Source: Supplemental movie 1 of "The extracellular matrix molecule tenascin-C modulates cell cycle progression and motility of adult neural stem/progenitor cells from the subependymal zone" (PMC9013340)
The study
The authors isolate cells from the subependymal zone of the lateral ventricle of 9–11-week-old wild-type and tenascin-C knockout mice. They culture them without added growth factors on poly-D-lysine alone, or with laminin-1 or tenascin-C added, and track individual cells and their progeny by time-lapse microscopy.

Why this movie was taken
It is the example of wild-type cells on the control substrate, poly-D-lysine, for comparison with knockout cells on the three substrates. Single-panel phase contrast, with no fluorescent marker. In the study, fields were imaged every 5 min for up to 6 days; this culture was kept for six days. The real time between frames of this file and the exact span shown are not stated, and many frames are duplicates. No clock or scale bar is visible.

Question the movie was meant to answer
How do wild-type cells on poly-D-lysine behave over time, in division, shape, movement and attachment to the substrate and to each other?

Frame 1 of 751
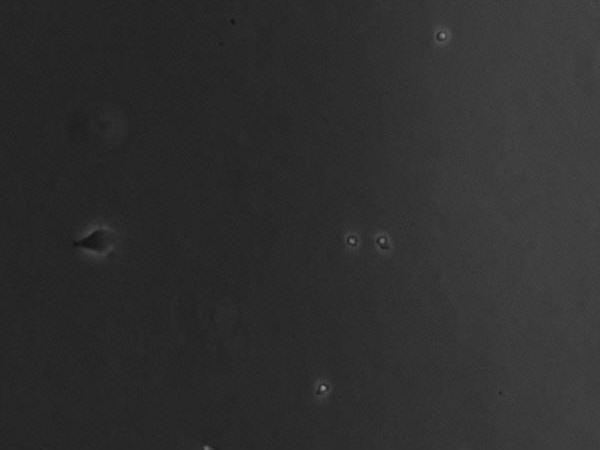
These cells come from the adult mouse subependymal zone, where slowly dividing astrocyte-like stem cells produce fast-dividing transit-amplifying progenitors, and these produce migrating neuroblasts. In the brain, this lineage lives in a matrix rich in laminin and tenascin-C, which cells sense through integrins and other receptors. Here, wild-type cells start on poly-D-lysine, a polycation that holds their negatively charged surfaces without offering a specific integrin ligand. Any matrix signal must come from what the cells secrete, probably including their own tenascin-C, or from the medium. Without added growth factors, the experiment tests how far they can grow, divide, move and stick together by themselves, as the baseline for the knockout cells.

At the start the culture is very sparse, so each lineage begins nearly alone. One cell has already attached and flattened: it is phase-dark, with a broad body tapering to a point, so its cytoskeleton is polarised. Its large, spread form suits an astroglia-like cell, but shape alone cannot prove stem identity. The few others are small, round and refractile, showing little spreading; they could be loosely attached progenitors, neuroblasts, or cells dying after dissociation. Two lie close together, but nothing yet shows that they are sisters.

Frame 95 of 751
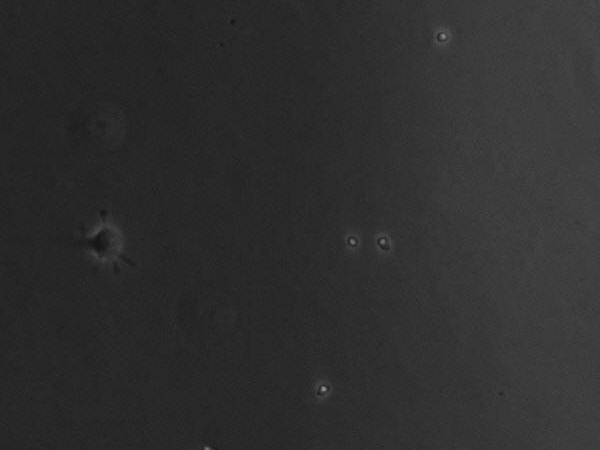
The attached cell loosens its single axis and becomes multipolar without migrating. It first draws in its tapered end and becomes compact, its body shifting away from that end by less than a cell width. It then sends out several short processes around its body and rebuilds one at the site of the old taper, so the first axis is paused rather than abandoned. Some processes end in dark, widened tips, like small growth cones, and one roughly opposite the taper is among the longest by the end. The compact phase yields no daughters, and the cell never becomes a bright sphere, so this was a change of shape rather than division. Probably actomyosin contraction pulls the old end in, while local actin assembly, backed by microtubules, pushes out new processes. Poly-D-lysine is sticky in every direction and offers no guiding cue, which may favour probing on many sides; secreted matrix could add integrin anchorage, but this movie cannot show that.

The small round cells neither spread nor move, including the close pair. This makes active neuroblasts less likely and dead or quiescent cells more likely, though stillness alone does not prove death.

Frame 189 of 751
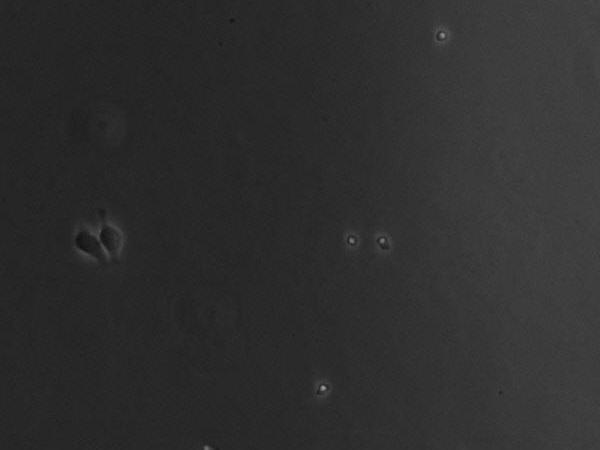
The attached cell completes its first division, so this wild-type progenitor can cycle on poly-D-lysine without added growth factors. It keeps its processes for the first part of the interval, then rounds into a smooth, bright-edged sphere, and next appears as two similar-sized daughters side by side. Such rounding is typical of mitosis: in other cells, focal adhesions are dismantled and cortical actomyosin stiffens to make room for the spindle. Equal size does not show equal fate, and an activated stem cell or a transit-amplifying progenitor could both divide like this.

The daughters spread quickly, sending out short processes, some near where the mother's had been, perhaps along retraction fibres or adhesive traces she left. They then shorten most of these and become plumper, but stay pressed together without migrating. Cadherin adhesion could hold them, or simply low motility on a uniformly sticky surface.

The small round cells still do nothing, further favouring dead or inactive cells.

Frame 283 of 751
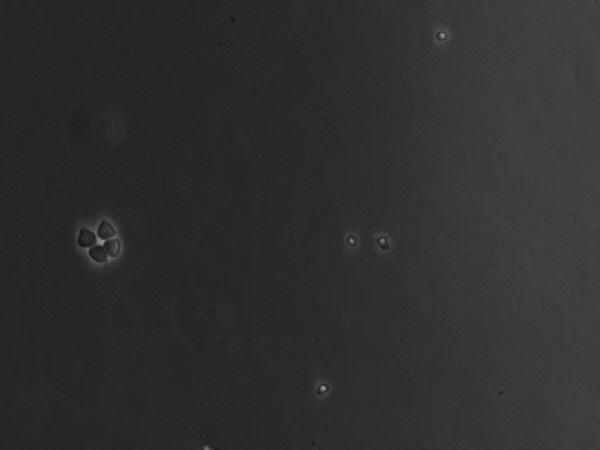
Both daughters divide, almost in step, taking the clone from one founder to four cells. For most of the interval they stay paired in interphase, repeatedly extending and shortening short, dark-tipped processes at both ends of the pair without moving away. Late on, both withdraw these processes and become smooth, bright-edged spheres together, the mitotic rounding seen in their mother. One splits into two while its sister is still a single, slightly elongated cell; the sister follows at the next sampled image. The near-synchrony, after a cycle lasting almost half the movie to this point, suggests the sisters inherited similar cell-cycle regulators, such as cyclin D and p21 levels, as in other sister cells.

The four are similar in size, each smaller than its mother, and the clone covers little more area, because they have only just divided. Their compact, process-free shape fits recent mitotic exit before respreading. Two rounds of division favour an amplifying progenitor, though an activated stem cell remains possible. The granddaughters stay clustered, again consistent with adhesion or low motility. The isolated round cells remain inert.

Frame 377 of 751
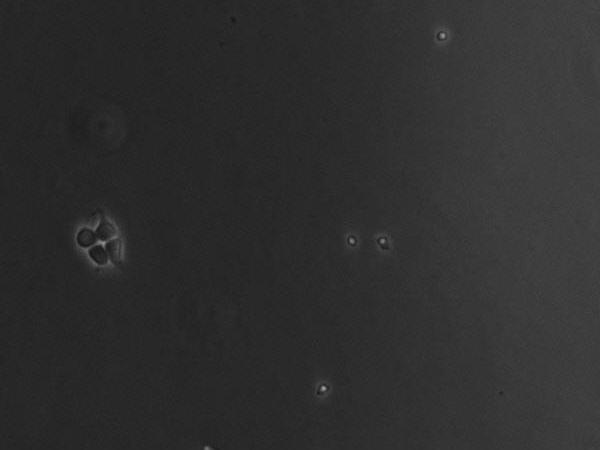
The four-cell clone spends this interval in interphase, respreading without gaining or losing a cell. Soon after the compact stage, the cells become angular and send out short, dark-tipped processes, which supports the earlier reading that they had just left mitosis. The clearest processes point away from the cluster, while the inner faces stay close together around a small gap. Contact may suppress protrusion there, as in other cell types, or neighbours may simply block it. The processes lengthen, bend and shorten but pull no cell away, so protrusion is active without becoming migration.

One cell follows a different course: it gradually loses its corners and is nearly circular by about two-thirds of the way through, then stays so to the end, while the other three remain angular or elongated. It stays phase-dark and round far longer than the brief, bright-edged spheres of the earlier divisions, so it is more likely a weakly spread interphase cell than one in mitosis. Sister cells can therefore hold the same substrate differently. The isolated round cells stay unchanged.

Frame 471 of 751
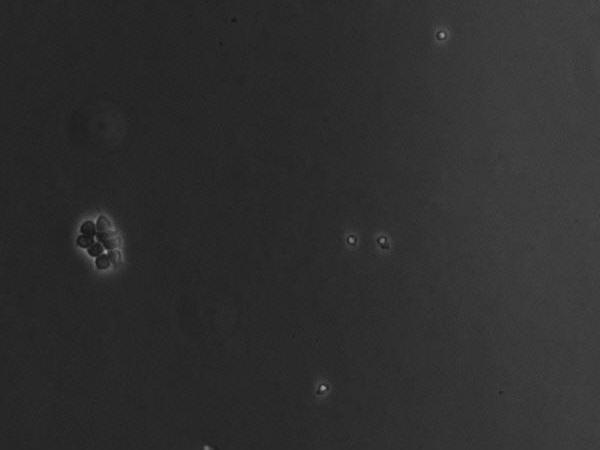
The clone completes a third round of division, going from four cells to eight, and all four mitoses can be followed. A cell on one flank rounds into a bright-edged sphere and splits first. The already round, dark cell brightens, a better sign of mitosis than its long-held round shape, and splits almost at once afterwards. The flank cell's sister rounds and divides next, and the round cell's sister last.

The first two cells to divide are therefore cousins, while each sister pair is now separated by more than its mother and aunt were: their divisions fell in adjacent sampled images, whereas this round is spread over about a seventh of a cell cycle. Inherited timing persists but drifts, perhaps through small differences in growth, contact or fate. Repeated doubling without added growth factors strengthens the case for an amplifying lineage; in similar mitogen-free cultures, fast-dividing astroglia give rise to transit-amplifying cells that divide up to five times [PMC4779908]. Daughters are smaller and the clone's outline grows only about a tenth, so growth and respreading lag behind division. Some cells overlap along one flank while others stay compact; none leaves the cluster. The isolated round cells remain inert.

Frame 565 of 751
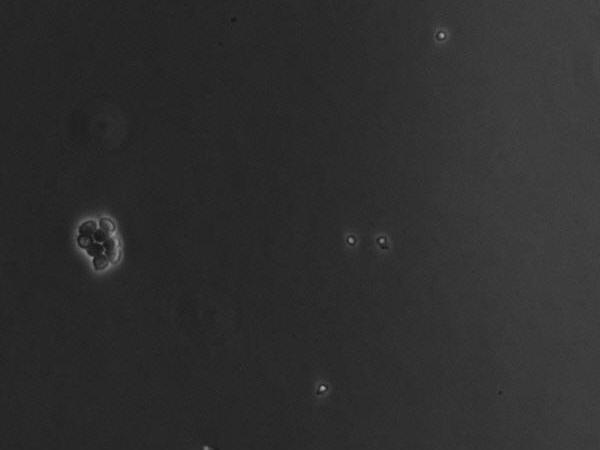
The clone spends this interval rearranging and packing together rather than clearly dividing. About eight cells can be followed throughout, matching the completed third round, although overlap along one flank could hide another cell. No cell forms the smooth, bright-edged sphere that marked earlier mitoses, so the eight are probably in interphase.

Cells at opposite ends of the clone each briefly extend a pointed tip outward, then withdraw it and become rounded. The bright gaps between the inner cells narrow, and a dark cell body comes to fill the centre. Interphase growth within an almost unchanged outline could close these gaps, as could cadherin adhesion and actomyosin tension drawing neighbours together. The cells along the overlapping flank become curved and bright-rimmed, probably thicker or partly raised on their neighbours rather than spread thin.

After the previous division round the cells respread with distinct processes, but here they stay mostly blunt. Contact between cells may now outweigh outward spreading on poly-D-lysine, though phase contrast cannot measure adhesion. No cell leaves, and the isolated round cells remain inert.

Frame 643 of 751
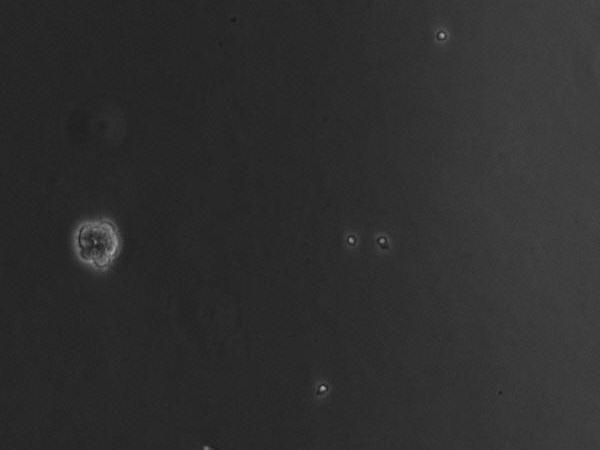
The clone changes from a flat cluster into a thicker, rounder, probably multilayered aggregate, as if cohesion between cells now outweighs their hold on poly-D-lysine. About eight cells remain distinct at first, and small bright-rimmed spheres appear, first on the overlapping flank and later over the middle. They could be mitotic cells or cells riding upward on their neighbours; no daughters can be traced. Borders then blur, starting on that flank, the long axis shortens by about a tenth while the width hardly changes, and a broad bright halo surrounds the clone. On the opposite flank a dark, round cell bulges out, and a small, very bright body protrudes near there for a moment; both are taken back into the outline. The isolated cells stay sharp, so a focus shift is unlikely.

Cadherin adhesion and actomyosin tension probably pull the cells together and upward, as when other cell sheets retract into spheroids. A fourth round of division would be due about now if the cycle kept its earlier length, so hidden divisions could add crowding. The grainy texture and bright bulge could instead mean blebbing or early death, but no fragments are seen leaving. Cell number can no longer be read reliably, and no cell migrates away.

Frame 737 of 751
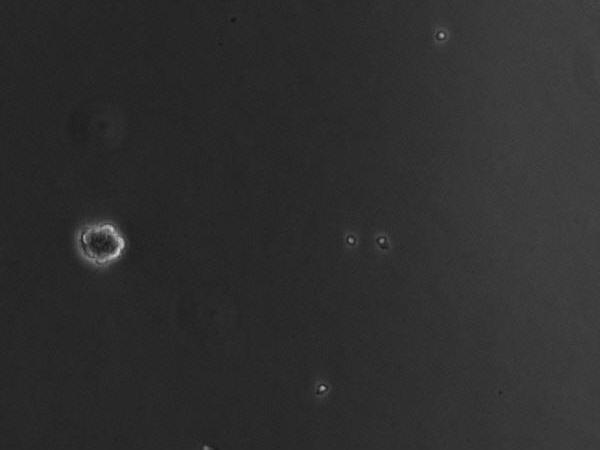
The clone continues to round up into a compact, neurosphere-like aggregate, and its members keep rearranging within it. Early on, two dark, rounded cells bulge from one flank with a cleft between them; they are then drawn back into a smoother outline rather than escaping. Pointed corners also form at the edge and disappear, none lasting as a process. Later the rim becomes scalloped with brighter lobes around a dark, unresolved core, and the footprint ends slightly smaller. The brightening edge and shrinking base fit cells stacked several deep, with cadherin adhesion and cortical actomyosin probably minimising the exposed surface. The lobes could also be blebs, and blebs too reshape repeatedly; the better argument against early death is that this continues for more than half a cell cycle without the mass breaking up, though death of some members is not excluded.

The aggregate stays almost in place, so some hold on poly-D-lysine probably remains, though still medium could also leave it there. No division can be traced, and hidden ones are possible. Overall, one founder has produced a cohesive, non-dispersing clone of at least eight cells, while the isolated round cells never joined in.

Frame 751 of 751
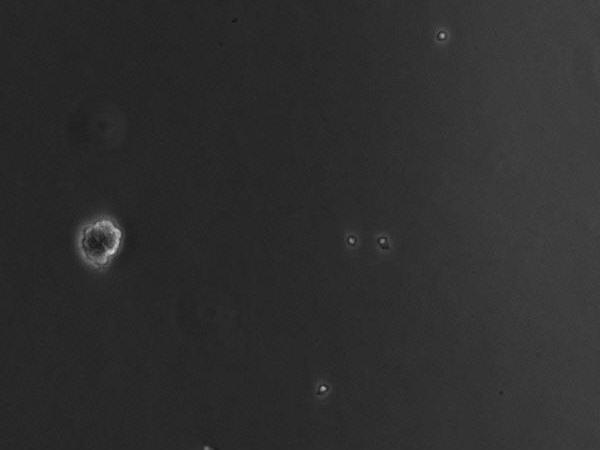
The aggregate keeps reshaping to the end of the movie without dispersing. Over this short interval its outline goes from slightly broad to tapered, then rounder, and finally oval with a notch between lobes on one flank, while its footprint stays about the same size. Cells probably shift against one another as cortical actomyosin tension and adhesion are continually rebalanced; slight rocking of a loosely held aggregate could also contribute. Such quick, reversible changes suggest living cells, though blebbing cannot be excluded. No mitotic sphere or daughter pair can be followed, and no cell sends out a lasting process or escapes.

For this wild-type clone, then, poly-D-lysine supports survival, repeated division and early process probing, but not migration away; cohesion ends up stronger than spreading. Whether secreted tenascin-C contributes needs the knockout comparison, and one clone cannot represent the whole population. The isolated round cells remain inert.

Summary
Adult subependymal progenitors can proliferate without added growth factors, and here one attached wild-type founder builds a clone in place. Real time is unstated, so frames give only relative durations. The founder starts tapered (frame 1), draws in, becomes multipolar by frame 95, then rounds and divides into two similar-sized daughters by frame 143. Both round together at frame 279 and give four cells by frame 283. The four respread, and a staggered third round (frames 427 to 449) gives eight. Successive divisions are thus about 140 to 170 frames apart. Short processes repeatedly extend and retract, probably by local actin assembly and actomyosin contraction, but never carry a cell away.

After frame 471 the cells pack together, and from about frame 603 to 643 they round into a thicker, probably multilayered aggregate that keeps reshaping to frame 751. Cadherin adhesion and cortical tension probably overcome adhesion to poly-D-lysine, although no molecule is labelled. Late divisions cannot be counted. The isolated round cells stay inert throughout.

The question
The movie answers partly: clearly for this one clone, but not for wild-type cells in general. Division is well supported, from one cell to two, four and eight. Shape changes from tapered to multipolar, then compact, then a spheroid-like aggregate (frames 643 and 751). Movement is limited to probing and local rearrangement; no cell leaves. The cells first spread on poly-D-lysine, then appear to favour one another, though phase contrast cannot measure either adhesion. Identity, fate and late survival remain unknown.

The study's knockout example on poly-D-lysine also reaches about eight cells, but they separate from the four-cell stage, keep thin processes and end dispersed. The contrast fits tenascin-C, secreted by wild-type cells, weakening hold on the substrate; tenascin-C is anti-adhesive for other cells too [PMC5630602]. One clone per genotype cannot prove this.

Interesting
1. The clone rounds up more than a cell cycle's length after reaching eight cells, about when a fourth round would be due. Crowding from hidden divisions, a size threshold, or changing cadherins, integrins or secreted matrix could each tip cohesion over substrate hold. The rounding is fairly certain; its cause is not. Compare clones of different sizes at equal age, block N-cadherin or myosin II, and image in three dimensions. A viability dye would test whether the late lobes are blebs of dying cells.

2. The founder's daughters divide within about 2 frames of each other, but in the next round sister pairs are 10 and 20 frames apart, and two cousins divide first. Inherited cell-cycle regulators may drift apart, or fates may diverge. The timing is clear, but it is one lineage. Track many clones with a FUCCI reporter, then stain for GFAP, ASCL1 and doublecortin.

3. Cell number rises eightfold by frame 449, while the clone's outline grows only about 2.3-fold. Divisions may outpace growth, or cells may become taller. The smaller footprint per cell is clear; smaller volume is uncertain. Measure cell volume and dry mass by confocal and quantitative phase imaging.

